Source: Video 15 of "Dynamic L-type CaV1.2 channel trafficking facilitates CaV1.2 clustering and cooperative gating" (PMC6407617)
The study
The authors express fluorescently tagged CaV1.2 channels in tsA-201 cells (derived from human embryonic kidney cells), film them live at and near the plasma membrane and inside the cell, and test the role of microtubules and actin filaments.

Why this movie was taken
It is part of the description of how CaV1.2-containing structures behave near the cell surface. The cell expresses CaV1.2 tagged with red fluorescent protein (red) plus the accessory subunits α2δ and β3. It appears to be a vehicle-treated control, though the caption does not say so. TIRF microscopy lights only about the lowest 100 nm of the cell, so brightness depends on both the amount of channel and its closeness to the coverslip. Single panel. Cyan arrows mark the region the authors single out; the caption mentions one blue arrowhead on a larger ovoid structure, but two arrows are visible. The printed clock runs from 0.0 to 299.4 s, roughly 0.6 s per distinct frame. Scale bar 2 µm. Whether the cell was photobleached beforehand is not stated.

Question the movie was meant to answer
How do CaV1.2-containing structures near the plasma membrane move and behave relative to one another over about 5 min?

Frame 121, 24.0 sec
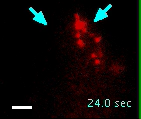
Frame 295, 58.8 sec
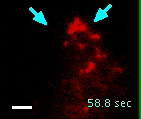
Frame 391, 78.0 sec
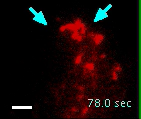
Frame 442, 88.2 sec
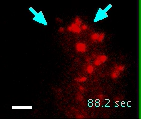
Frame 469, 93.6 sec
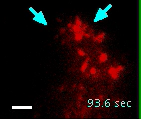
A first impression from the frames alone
The deep anchor site is already visited at 16.8 s, before the compartment called 'held' exists. Seen: a punctum at 16.8 s lies within a few tenths of a micron of the place where the held body sits from 93.6 s to about 237 s, and a body is again within about 0.5 µm at 299.4 s. The site is therefore used across almost the whole movie by bodies that come and go, including a near-empty moment at 162.6 s. Inference: there is a lasting local anchor, perhaps a microtubule crossing, microtubule end or ER contact, that captures successive CaV1.2 carriers. This would be a fixed relay station, not a fixed organelle. The early visit could be chance passage.

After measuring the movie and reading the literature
Early visit is a passer-by, not an anchor
In this one cell, a spot does hold calcium-channel carriers for minutes, but the early visitor at 17 seconds was one half of a splitting carrier that moved through without settling, so it does not show that an anchor was already there.

What cannot be said comes first. Nothing here labels microtubules, actin or ER, no drug was applied to this behaviour in the movies opened, and one colour cannot show whether a held body stays the same body. The anchor is therefore untested as a mechanism; what can be tested is whether the early visit supports it. It is one visit at one site in one cell.

The site is real. A patch a few tenths of a micron wide, inward of the tip, is filled in 70% of frames after 46 s, the 99.5th percentile of its surroundings. A punctum lies 0.3 µm away at 16.8 s, the site is nearly empty at 162.6 s, and a body lies 0.35 µm away at the end.

The early visitor is one half of a carrier that splits just inward of the site at about 15 s. It crosses 1.1 µm in 3.6 s without settling, whereas parked bodies shift 0.1-0.3 µm in about a minute. A dim spot remains half a micron off until about 21 s, so its end is unclear, but the site is at background from 25 to 37 s. The hold starts at 46-48 s when another body arrives from above.

Such passages are common: 45% of field points had a carrier within 0.5 µm in those eight seconds, 21% within 0.3 µm; a stay as long as this one is rarer, 16% and 10%. Traffic-matched controls had an earlier visit 68% of the time.

From 46 to 243 s the neighbourhood is almost continuously filled, and at least two bodies merge in. This fits a lingering compartment that receives carriers. Against that, the site refills in place after the two-second gap, early traffic correlates with later occupancy (rho 0.47), and one of two runs of the pause-return test is borderline (p=0.05; not). Across four movies 17 of 20 late-held sites had earlier visits against 11.6 expected (p=0.005), but 15 of these sites are from Video 1 and selection by occupancy favours the result. I keep fixed sites as a rival, about 0.25.

Fig. 5Aiv appears by eye to picture this very split as 'break-and-run', and the text names junctions or hotspots. The nearest other work opened is PMC5300901, where vesicles revisit membrane sites without needing anchors; actin patches that stall organelles are in PMC6669925. Nothing established here is new.

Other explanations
1. Lasting local anchor (microtubule end or crossing, ER contact, actin patch). For: sharp site; refilled in place after 162.6 s; body nearby again near 295 s; pooled excess 17 of 20 vs 11.6. Against: the early body does not stop; empty 25-37 s; main movie alone 2 of 2 vs 1.4, p=0.46; final body 0.35 µm off. No label, so mechanism untested. About 0.25.
2. Re-used route through the site. For: carriers enter from above and below; broad early/late correlation. Against: tracks not visible. About 0.3, compatible with the main reading.
3. Axial excursion in TIRF for the near-empty 162.6 s moment. For: about 2 s dip, recovery in place. Against: patchy, with neighbouring spots at 163 s, so replacement is not excluded. About 0.5 for that moment.
4. Drift or edited frames. Against: no abrupt change or whole-field shift above 0.05 µm at these times; 30 s block registrations vary by up to about 0.2 µm, but reflect moving bodies too. Under 0.05.

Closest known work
Nearest: PMC5300901 (opened): dense-core vesicles re-use routes and revisit membrane sites, explained by Brownian motion among non-reactive SNARE depots, without actin tracks. Same: successive carriers at the same near-membrane sites. Differs: cargo, sample size, modelling. Left as new here: only a possible CaV1.2 case, not established.
PMC6407617 (source; opened): same movie; the fission event apparently pictured; junctions/hotspots described; no recurrence analysis found.
PMC6669925 (opened): F-actin patches stall lysosomes and peroxisomes in dendrites, myosin V as tether; the anchor idea tested with a label and offset controls.
PMC3423385 (opened): GLUT4 fusion sites correlate with microtubules; no revisit result in passages read.
PMC6135870 (opened): CaV1.2 on microtubules and cortical actin, Rab11a recycling; no fixed relay site in passages read.
PMC7873188 (abstract only): pauses at microtubule ends in axons.

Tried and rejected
Automated linking breaks or swaps at merges, so kymographs and short seeded follows were used; the seeded follows also swap (early body after 19.2 s; after 171 s) and those parts are dropped. Pause-recurrence by random relocation: borderline to null, underpowered. Merged-episode count at the site (n=2) dropped because merging joins 91-276 s. First cross-movie list contained annotations at 100% occupancy; redone with masks, then with traffic-matched controls. Video 13 appears only in the discarded a check. Template match of Video 14 to the main movie: best NCC 0.82 at wrong time and scale, rejected.

